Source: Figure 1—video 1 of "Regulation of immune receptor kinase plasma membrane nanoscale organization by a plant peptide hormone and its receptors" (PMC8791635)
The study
The authors use live imaging, biochemistry and immune assays in Arabidopsis thaliana to ask how the receptor kinase FERONIA (FER), LRX proteins and the peptide RALF23 relate to the organization of the immune receptor kinases FLS2 and BAK1 at the plasma membrane.

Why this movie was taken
It is part of the basic comparison of FLS2 with and without FER; no peptide treatment is mentioned. FLS2-GFP, expressed from its own promoter, is filmed at the surface of cotyledon epidermal cells of 5-day-old seedlings by variable angle TIRF microscopy, which images fluorescence near the cell surface. Left panel: Col-0 (wild type); right panel: fer-4 (FER knock-out). Grey/white signal is FLS2-GFP. The red lines drawn during the movie are not explained in the caption; they are presumably the single-particle trajectories from the authors' tracking. Images are 0.2 s apart (5 per second); the printed clock runs from 0.0 to 19.8 s. Many frames in the file are repeats. Scale bar 1 µm.

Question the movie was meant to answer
How do FLS2-GFP particles behave over time in the plane of the membrane, and does this differ between Col-0 and fer-4?

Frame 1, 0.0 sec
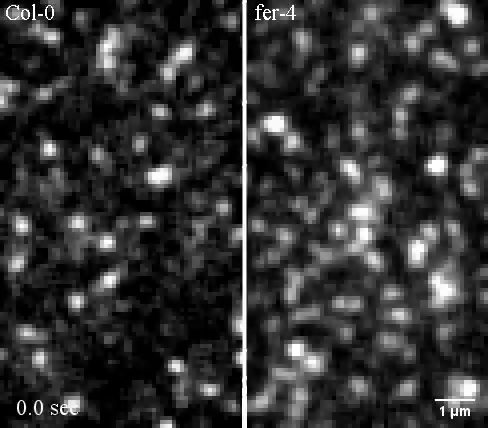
FLS2 is the receptor kinase that lets epidermal cells sense bacterial flagellin. Its leucine-rich-repeat ectodomain projects into the wall space, a single helix crosses the plasma membrane, and its kinase domain faces the cytosol. From other work, flagellin peptide binding makes FLS2 pair rapidly with its co-receptor BAK1, so where the receptors sit and how freely they move could affect signalling. FER, another receptor kinase, binds RALF peptides, is linked to wall-associated LRX proteins, and has been proposed to act as a scaffold for FLS2–BAK1 assembly. Comparing Col-0 with fer-4 asks whether FER also shapes FLS2 behaviour in the membrane without added peptide.

At this moment FLS2-GFP is unevenly distributed in both genotypes, concentrated in discrete foci over a weak background, as expected for a receptor gathered into small membrane domains. Most foci are near the optical resolution limit, so each could hold one or several receptors. In Col-0 many foci stand apart, whereas in fer-4 they look more crowded, with several merging into larger bright patches. That may reflect altered clustering or receptor density, but one cell patch per genotype, with TIRF angle and display scaling unknown, cannot decide it. Mobility cannot be judged from a single time point.

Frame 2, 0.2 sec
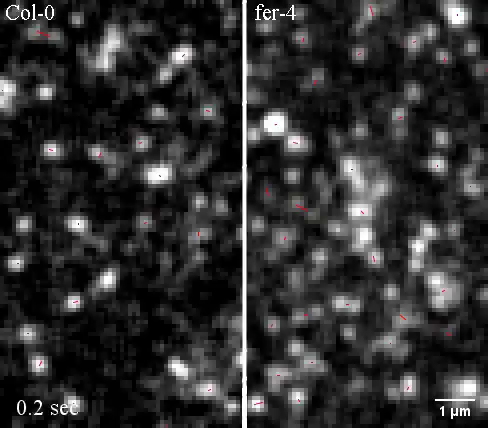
Most FLS2-GFP foci hold their place over this first 0.2 s in both genotypes, so the receptors are largely confined rather than drifting freely. The brightest foci in Col-0 and fer-4 persist at nearly the same positions, and most of the new lines, presumably first tracking steps, are well under 0.2 µm, close to what localization error alone could give. From other work, plant plasma-membrane proteins diffuse slowly, partly because the cell wall restrains them; FLS2's ectodomain, projecting into the wall, probably feels that drag.

A few dim particles have steps of about 0.3 µm, in Col-0 as well as fer-4. These could be a more mobile receptor pool, or neighbouring faint spots wrongly linked. Dim foci also brighten and fade, which at this signal level may be noise rather than arrival or loss of receptors. More particles are tracked in fer-4, matching its crowding, but one step cannot show a mobility difference.

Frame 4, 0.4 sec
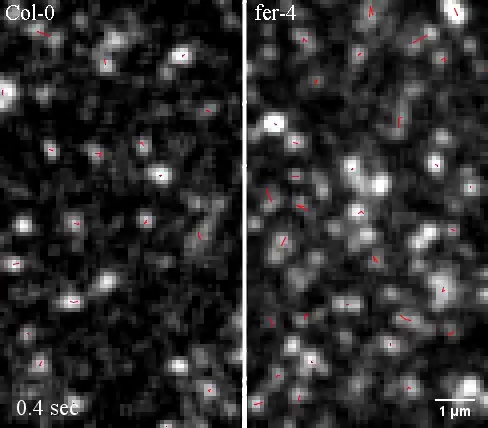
Most FLS2-GFP particles are still confined: with a second step added, many tracks in both genotypes fold back over the first instead of extending. Receptors trapped in small domains would do this, but so would localization error, which makes successive steps tend to reverse. A few fer-4 particles shift further. A bright focus near the edge of the patch moves about 0.2 µm, and one track jumps about 0.3–0.4 µm, though it lies between two close foci and could be a change in their relative brightness or a linking error.

The brighter patches seem to be groups of neighbouring foci rather than single large domains. The elongated Col-0 patch now resolves into two spots, and in the central fer-4 group one member brightens sharply while another dims. This could reflect receptors regrouping, fluorophore fluctuation or small axial movement. Two steps suggest somewhat livelier motion in fer-4, but do not establish it.

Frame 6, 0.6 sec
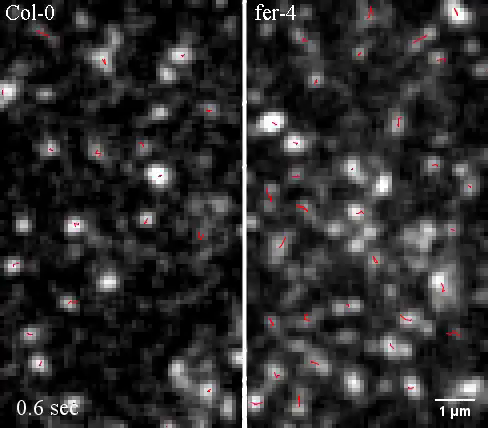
The FLS2 foci mostly remain confined, while receptor signal within the crowded fer-4 groups redistributes from one 0.2 s step to the next. In fer-4 a bright close pair fades into a diffuse patch, another pair becomes a dimmer elongated one, and a nearby weak focus brightens. Receptors could be exchanging between neighbouring domains, but blinking, bleaching or small axial shifts could look the same. Clathrin-mediated uptake is an unlikely general explanation, since plant endocytic sites typically last many seconds.

Col-0 receptors fluctuate too: an isolated focus brightens from a faint spot and a tracked one dims, while the brightest foci persist in place.

The fer-4 steps need caution. In the largest patch the track extends about 0.15 µm as signal concentrates on one side, which need not mean a receptor travelled. This weakens my earlier suggestion of livelier motion in fer-4, because crowding alone can shift the tracked centre.

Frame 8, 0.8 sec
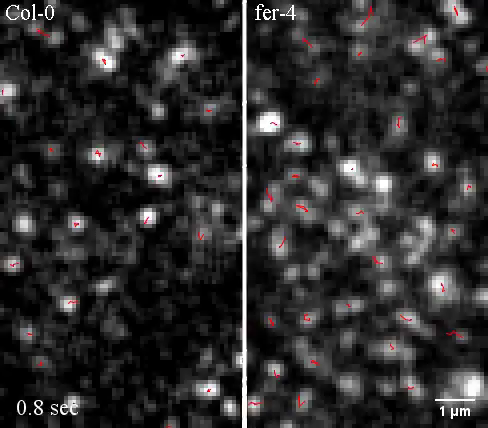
FLS2 foci keep their positions while the amount of receptor signal in them changes quickly, now as clearly in Col-0 as in fer-4. In Col-0 one bright isolated focus drops to a faint elongated spot within 0.2 s and another tracked focus nearly vanishes, yet neighbours within 1–2 µm brighten in place. Such opposite changes argue against a uniform change in focus or illumination. Foci holding only a few receptors would fluctuate this way through GFP blinking or bleaching; local membrane movement or receptors leaving a domain remain possible.

In fer-4 a tracked central focus dims sharply, and the diffuse group beside it resolves into a chain of spots, probably several small domains. The largest patch looks more compact again with little track extension, consistent with confinement. The longest new step, about 0.3 µm, crosses dim, diffuse signal, so it may be a mobile receptor or a linking error. A genotype difference in mobility is still unproven.

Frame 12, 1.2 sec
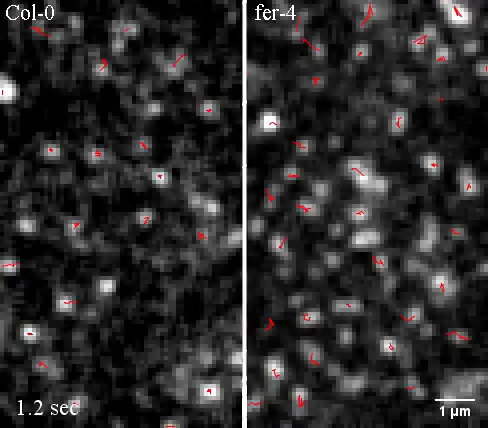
Most FLS2-GFP receptors stay confined over 1.2 s in both genotypes: compact tracks keep folding over the same 0.1–0.2 µm rather than spreading as free diffusion would predict. The wall and local membrane organization probably hold them, though localization error contributes to the zigzags.

The two clearest longer displacements are similar in Col-0 and fer-4. By 1.0 s, a Col-0 focus stretches into an elongated spot and its track jumps about 0.4 µm along it before the signal fades. By 1.2 s, a central fer-4 track extends a similar distance toward its bright neighbour. Receptors may be hopping between adjacent domains, but the Col-0 focus already had a faint companion at 0.8 s, so one spot dimming beside another could also produce the jump.

Signal turnover also continues in both: some Col-0 foci dim while others brighten in place, and a large fer-4 focus becomes a diffuse patch, through dispersal, bleaching or axial movement. No genotype difference in mobility is evident yet.

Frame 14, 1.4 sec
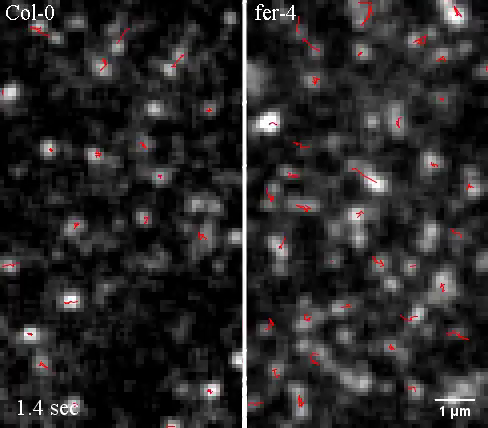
FLS2 receptors remain mostly confined in both genotypes, and the new long steps run between neighbouring domains. In Col-0, one track jumps about 0.4 µm between two spots that were both present at 1.2 s; the upper dims while the lower persists. The Col-0 focus that jumped earlier now shows signal at both ends of its track, favouring adjacent domains trading brightness over a receptor crossing the membrane. In fer-4, the central track extends to roughly 0.6 µm as its dimmer neighbour becomes the brightest spot and the starting end fades. Receptor transfer remains possible, but a brightness switch explains this too.

Foci also lose signal abruptly in both: an isolated bright Col-0 focus almost vanishes, and two bright fer-4 foci dim sharply, while other spots brighten. Endocytosis would probably take longer than one 0.2 s step, so blinking, bleaching or a small axial shift is likelier. The compact tracks have hardly widened, and a genotype difference in mobility remains unproven.

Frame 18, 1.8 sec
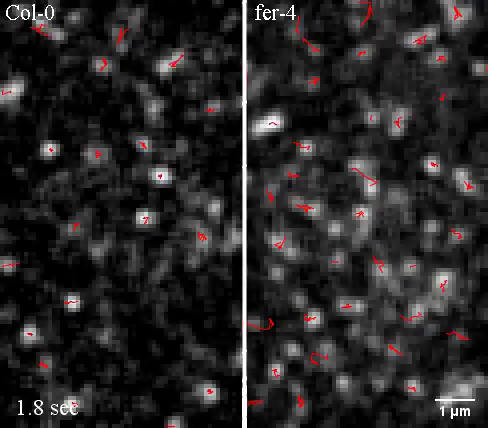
FLS2 receptors are still held in place in both genotypes, and several apparent hops now reverse or stall, as expected if receptor domains lie side by side and trade brightness. In Col-0, the two tracks with the longest jumps fold back along their own paths, one over a spot pair now blurred into a single elongated signal. In fer-4, the central domain that had become brightest fades by 1.6 s, and by 1.8 s both ends of its track carry signal, weakening the case for a receptor crossing between them. Another fer-4 track advances about 0.3 µm, then turns back.

One fer-4 track at the patch edge extends about 0.6 µm in a single step, but through dim signal, so it may be a linking error. Two Col-0 foci brighten strongly in place while others dim, again compatible with GFP fluctuation or slight axial movement. More tracks wander in fer-4, but its crowded foci also offer more chances for false links, so slower or freer diffusion remains undecided.

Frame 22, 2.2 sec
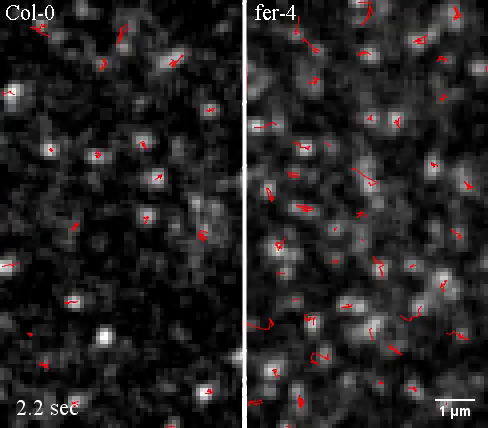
FLS2 receptors stay confined, and this interval shows most clearly that receptor signal can appear or vanish without receptors travelling. In Col-0, one bright focus dims by 2.0 s and is lost by 2.2 s, while a site about 2 µm away, faint at 1.8 s, becomes one of the brightest in a single step. Crossing that gap so quickly would require diffusion far faster than the compact tracks indicate, so these are probably independent events. GFP recovering from a dark state, local membrane approach or vesicle arrival could each explain the gain; fusion cannot be inferred from one frame.

In fer-4, the brightest elongated focus dims and resolves into two spots about 0.5 µm apart, with the track now spanning both, suggesting neighbouring domains or a separating cluster. The large patch near the cell-patch edge fades while another strengthens centrally. Several short new tracks start in fer-4, suggesting frequent signal turnover there, though its crowding makes new detections likelier. Faster mobility remains unproven.

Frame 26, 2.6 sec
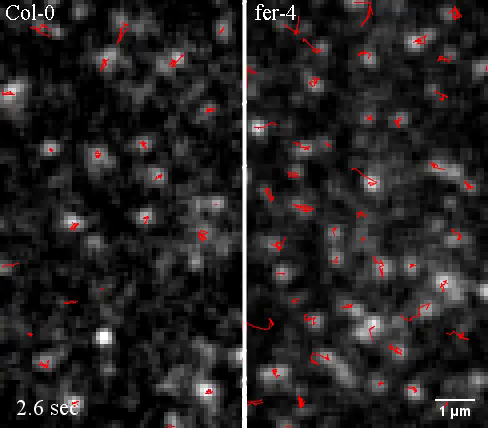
FLS2 receptors remain confined in both genotypes, and some signal changes now outlast a single step. In Col-0, the focus that appeared at 2.2 s stays bright and fixed through 2.6 s, so it was not a one-frame flicker: a receptor cluster or newly arrived vesicle may be held there, though reactivated GFP remains possible. It carries no visible track, so the drawn trajectories do not sample every particle. Another Col-0 focus lost by 2.4 s stays absent, compatible with bleaching or departure, while a faint tracked focus brightens in place.

In fer-4, the central paired signal has collapsed to its lower spot, which holds position with little new motion, whereas two elongated signals appear at 2.6 s. One stretches from a tracked focus toward its neighbour as the track advances about 0.3 µm. These could be receptors moving during the exposure or adjacent domains blurring together; one frame cannot tell. Faster mobility in fer-4 remains unproven.

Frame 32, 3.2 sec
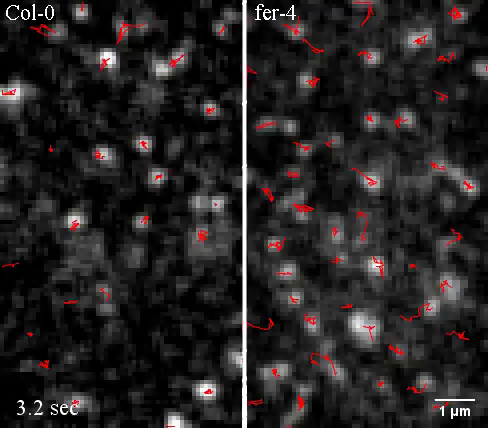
FLS2 receptors keep losing signal in place in both genotypes. In Col-0, the bright untracked focus first seen at 2.2 s holds position and brightness through 3.0 s, then is gone at 3.2 s. A static, roughly 1 s on-off episode suits blinking or bleaching of a few GFPs, or a vesicle briefly near the membrane, better than a dispersing cluster. Two tracked Col-0 foci are also lost, one after flaring at 2.8 s.

In fer-4, the elongated signal linking two foci lasts from 2.6 to 3.2 s as one end brightens. That weakens blur from receptor movement within one exposure and favours adjacent domains. Two previously separate central tracks are now joined by a line of about 0.6 µm, as a link between different receptors would look, though a real hop is possible. Another track advances about 0.4 µm along a fading streak, a better candidate for movement. Col-0 also has a 0.5 µm extension, so no mobility difference is established.

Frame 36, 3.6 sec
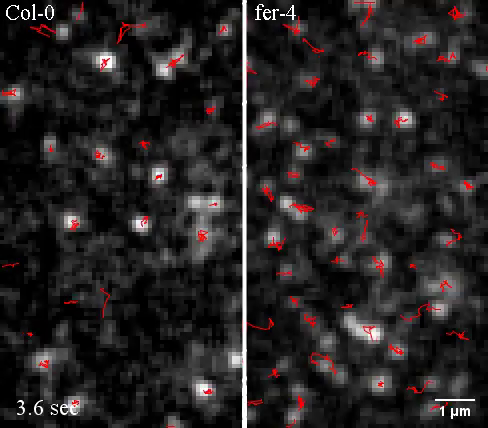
FLS2 receptors stay confined in both genotypes, and some membrane sites now regain signal after going dark. In Col-0, a faint tracked site brightens by 3.4 s and persists, and another, dark at 3.2 and 3.4 s, lights up at 3.6 s within about 0.1–0.2 µm of its earlier short track. Return to the same place suggests GFP recovering from a dark state or receptors reoccupying a fixed domain; a chance arrival nearby cannot be excluded. Meanwhile one nearby focus fades over two steps without moving, while another brightens and holds.

In fer-4, the largest focus stretches into a bar about 0.8 µm long with signal at both ends, while its track loops within roughly 0.3 µm. That resembles neighbouring domains changing brightness more than a travelling receptor. The bridge between two other foci fades, and two separate foci brighten in place. Col-0 also has a track that extends about 0.5 µm through very dim signal, possibly a false link, so a mobility difference remains unproven.

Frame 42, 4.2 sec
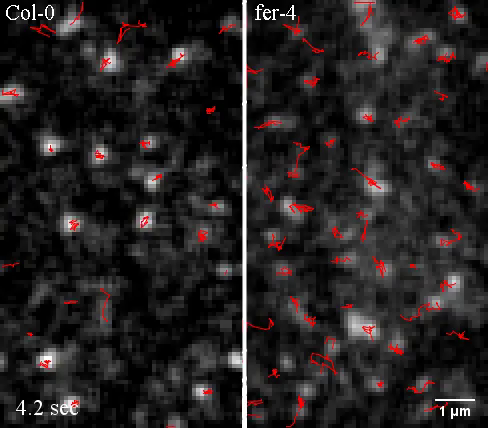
FLS2 receptors remain confined in both genotypes, and Col-0 gives another case of a membrane site regaining signal in place. A tracked site dark at 3.6 s lights up at 3.8 s within about 0.2 µm of its old track and stays lit through 4.2 s. This fits GFP recovery or receptors reoccupying a fixed domain. Another tracked Col-0 site flares at 3.8 s, then fades by 4.2 s. In the elongated Col-0 pair, signal switches from one end to the other while the track retraces the same line, again favouring adjacent domains.

In fer-4, the bar persists until 4.0 s, then one end dominates, yet its track stays compact near the dimmer end, supporting neighbouring domains. A bright focus fades stepwise without travelling, as bleaching or gradual loss might. A line of about 0.6 µm now joins two formerly separate tracks as the starting focus dims, so a false link is likely. Faster mobility remains unproven.

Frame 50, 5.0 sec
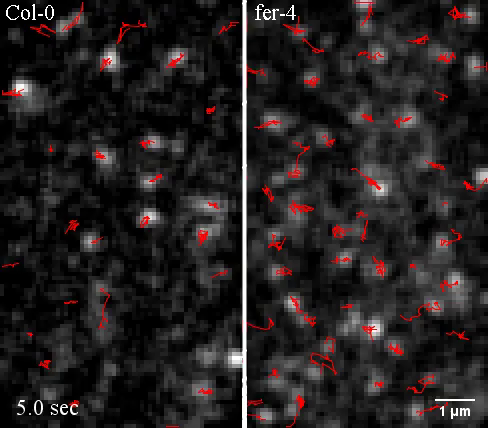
FLS2 receptors remain confined in both genotypes, while several Col-0 membrane sites lose their signal without the receptors visibly moving away. One bright focus vanishes between 4.2 and 4.4 s and stays absent. Another holds through 4.6 s, then is gone by 4.8 s, and a third fades over about two steps. Abrupt losses fit bleaching or blinking of a few GFPs, though departure from the membrane is possible. A new focus appears at 4.4 s about 0.7 µm from the second site while that site is still bright, so it is not the same particle relocating.

In fer-4, both ends of the large bar are bright at 4.4 s, then the end carrying the compact track dominates by 5.0 s. This strengthens the case for neighbouring receptor domains changing brightness independently. The accumulated tracks now differ between genotypes: about two-thirds in fer-4 span more than 0.5 µm, against about a quarter in Col-0. This is the pattern expected if receptors are less restrained without FER, but crowded fer-4 foci also invite false links, so faster mobility is not established.

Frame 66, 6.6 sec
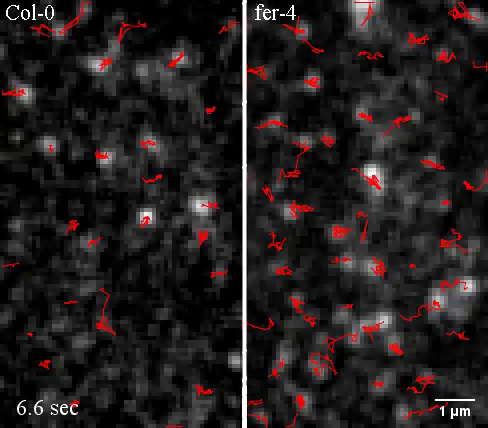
FLS2 receptors remain confined in both genotypes, and signal again returns to fixed sites after gaps. In Col-0, a bright tracked focus nearly disappears at 5.4 s, is back one step later at 5.6 s and is bright at 6.6 s, with its track barely widened. Another is dark from 5.6 s and returns by 6.2 s. Such quick recovery fits GFP blinking or brief axial movement better than endocytosis followed by redelivery, though reoccupation of a fixed domain remains possible.

In fer-4, the central elongated signal peaks at one end at 5.0 s, at the other by 5.8 s, at the first at 6.2 s and at the second again at 6.6 s, sometimes switching within a single 0.2 s step. The ends are about 0.4 µm apart. A receptor shuttling that far that fast would diffuse at roughly 0.2 µm²/s, some 40 times the 0.005 µm²/s measured for FLS2-GFP in other work (PMC6601011), so neighbouring domains fluctuating independently is likelier. A crowded patch resolves into two foci about 0.9 µm apart as a track advances about 0.4 µm to one of them, possibly real movement. Another fer-4 track's 0.5 µm extension crosses very dim signal, so it is weak evidence for faster mobility.

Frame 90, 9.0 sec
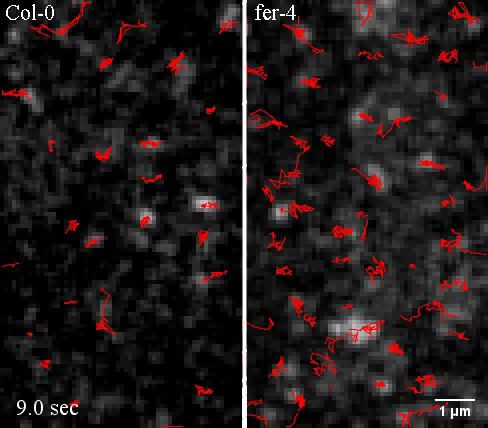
FLS2 receptors in Col-0 show their confinement most clearly here: two bright foci stay lit in every view sampled over 2.4 s, with barely widened tracks. Others disappear in place at different times: one between 7.4 and 7.8 s, another fading by 8.2 s and gone by 9.0 s after a faint return, and a close pair dimming after 8.2 s. Staggered losses beside stable neighbours suggest that each site bleaches, blinks or loses receptors independently, rather than the whole membrane moving out of focus.

In fer-4, the central focus also stays fixed, but the crowded regions reorganize. The two foci about 0.9 µm apart blur into a diffuse patch by 7.4 s and then fade, while another group becomes a bar about 1.2 µm long, through regrouping or neighbouring domains brightening together. Several fer-4 tracks lengthen by 0.4–0.6 µm, more than most in Col-0. That is compatible with freer receptor movement, but some extensions cross dim signal where false links are likely.

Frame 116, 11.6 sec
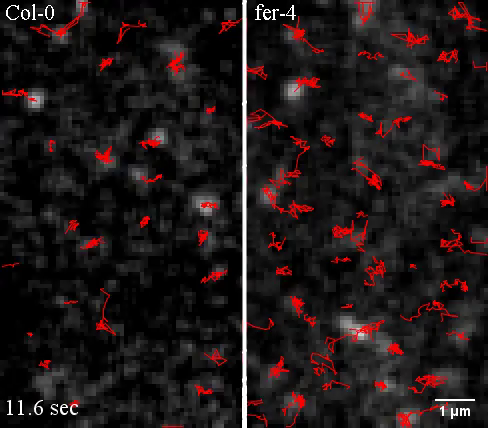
FLS2 receptors in Col-0 can stay at one membrane site for seconds yet drop out of detection quickly. One of the two foci that had been stable at 9.0 s is lost by 9.4 s, flashes back at the same place at 10.4 s and fades again within about half a second, while the other remains lit in place to 11.6 s. Two other Col-0 sites brighten by 9.4 s and persist within about 0.2–0.3 µm. The return to the same spot favours GFP blinking, or a receptor reoccupying a fixed domain, over permanent bleaching of everything there.

In fer-4, the 1.2 µm bar contracts to one bright focus by 9.8 s, drops sharply between 10.6 and 11.2 s, then partly returns as an elongated signal. Its track barely extends, which favours neighbouring domains changing brightness over a receptor cluster travelling. Nearby, a focus peaks around 9.8–10.2 s and fades as its track lengthens about 0.5 µm, so that movement is poorly supported. Several fer-4 foci are dim at 11.2 s, perhaps partly from an axial shift, but a bright edge focus argues against uniform defocus. Wider fer-4 tracks hint at looser confinement without proving it.

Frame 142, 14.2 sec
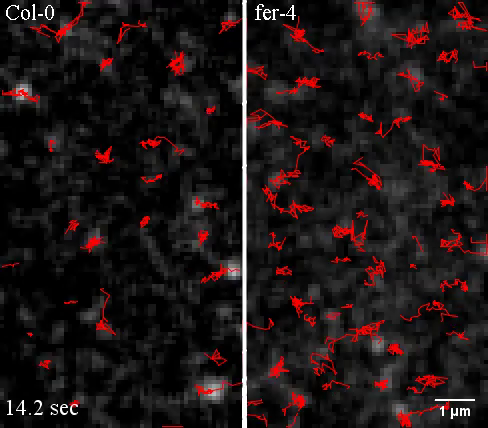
FLS2 receptors in Col-0 remain largely confined, but one cluster now gives the best-supported displacement so far. It appears at the edge of the imaged patch at 12.6 s and its signal shifts inward step by step, about 0.6 µm by 13.8 s, then settles roughly 0.4 µm from where it was first fully in view. Intermediate positions fit a moving cluster. It comes to rest where an earlier focus had gone dark at 4.4 s, so a relighting neighbouring domain could contribute. Another Col-0 focus dims at 12.4 s, recovers, and ends about 0.3 µm along its existing track. A third is lost by 12.4 s, and its track then runs about 0.7 µm through dim signal, probably a false link.

In fer-4, the bright elongated signal drops by 12.0 s into two weak foci, and a pair lighting up nearby at 13.2 s fades within a second. By 14.2 s few distinct fer-4 foci remain over diffuse signal, through bleaching, slight defocus or receptor dispersal. Many fer-4 tracks barely grow, and some of the longest new extensions are in Col-0, so this interval does not strengthen the hint of looser confinement in fer-4.

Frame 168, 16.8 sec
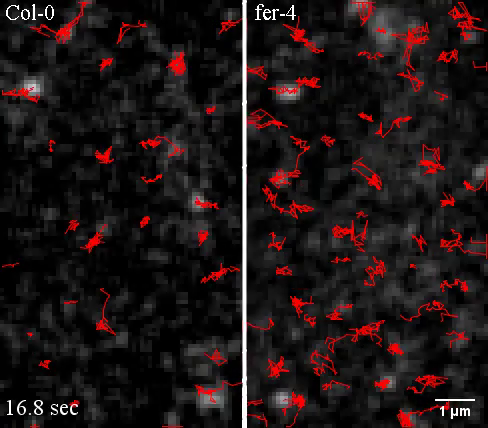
FLS2 foci re-form in fer-4 over this interval, so the earlier loss of distinct foci was not simply permanent bleaching. Two sites near the edge of the imaged patch brighten, one by 15.2 s and the other by 15.8 s, and both remain lit to 16.8 s. Dark-state recovery, a return toward the TIRF plane, receptor delivery or regrouping could each explain this. Another fer-4 focus, faint at 14.2 s, brightens by 15.0 s, splits into two spots at 15.8 s and becomes a bar by 16.8 s, while its track shuttles over about 0.6 µm. That again suggests neighbouring domains fluctuating or receptors moving between them.

In Col-0, three foci persist with little displacement, whereas a new one appears abruptly at 14.8 s, stays nearly fixed through 15.8 s and is faint by 16.4 s. Its track extends about 0.3 µm only as signal fades, weak evidence for movement. The broader fer-4 excursion favours looser confinement, but adjacent domains would mimic it.

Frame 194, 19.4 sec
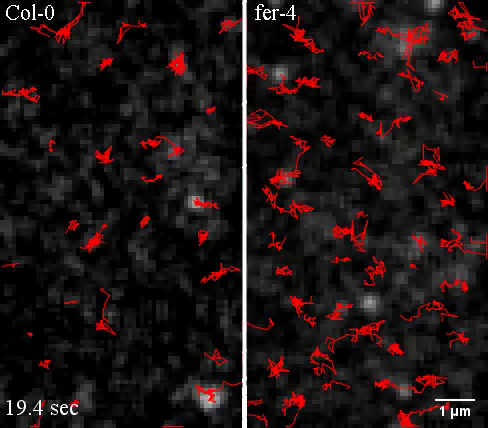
FLS2 foci in fer-4 now give that genotype's best evidence for real lateral movement. One stays nearly fixed until 17.6 s, then shifts stepwise by about 0.5 µm by 19.4 s, dimming but visible throughout. Its gradual advance fits a drifting cluster better than two domains swapping brightness, although this site showed two spots at 15.8 s, so one outlasting the other could contribute. One of the two recovered fer-4 sites fades after 17.2 s. The other holds its place to 18.8 s, then moves about 0.3 µm by 19.4 s with its track following the visible focus. Its line then meets an older neighbouring track, which makes the path look longer than the movement.

In Col-0, one focus stays lit in place throughout, another is lost by 19.0 s with little displacement, and a third disappears and returns within about 0.2 µm, again favouring blinking or a fixed domain. The wider tracks still favour looser FLS2 confinement without FER. However, the Col-0 cluster that moved inward at 12.6–13.8 s travelled at least as far and faster, so single drifting foci do not separate the genotypes.

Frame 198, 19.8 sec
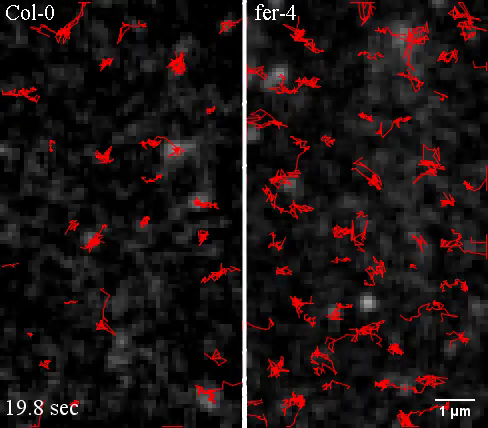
FLS2 receptors stay confined through the last 0.4 s in both genotypes, and signal changes at fixed membrane sites while the tracks barely grow. In Col-0, two previously tracked sites regain signal at 19.6 s within about 0.3 µm of their old tracks, while two persistent foci dim in place by 19.8 s. In fer-4, one focus nearly disappears at 19.6 s and returns broader at 19.8 s, while a bright untracked focus holds still, so some receptors remain confined without FER. GFP blinking or slight axial movement probably explains most of these changes.

Over the whole movie, about half of the Col-0 tracks and about four-fifths of the fer-4 tracks come to span more than 0.5 µm, and fer-4 has nearly twice as many. Tracks that touch are counted together, which inflates the spans. This fits FER helping to restrain FLS2, perhaps through a scaffold or wall link, but the denser fer-4 foci early on, false links and unequal track durations could also widen them. Diffusion measurements across many cells are needed.

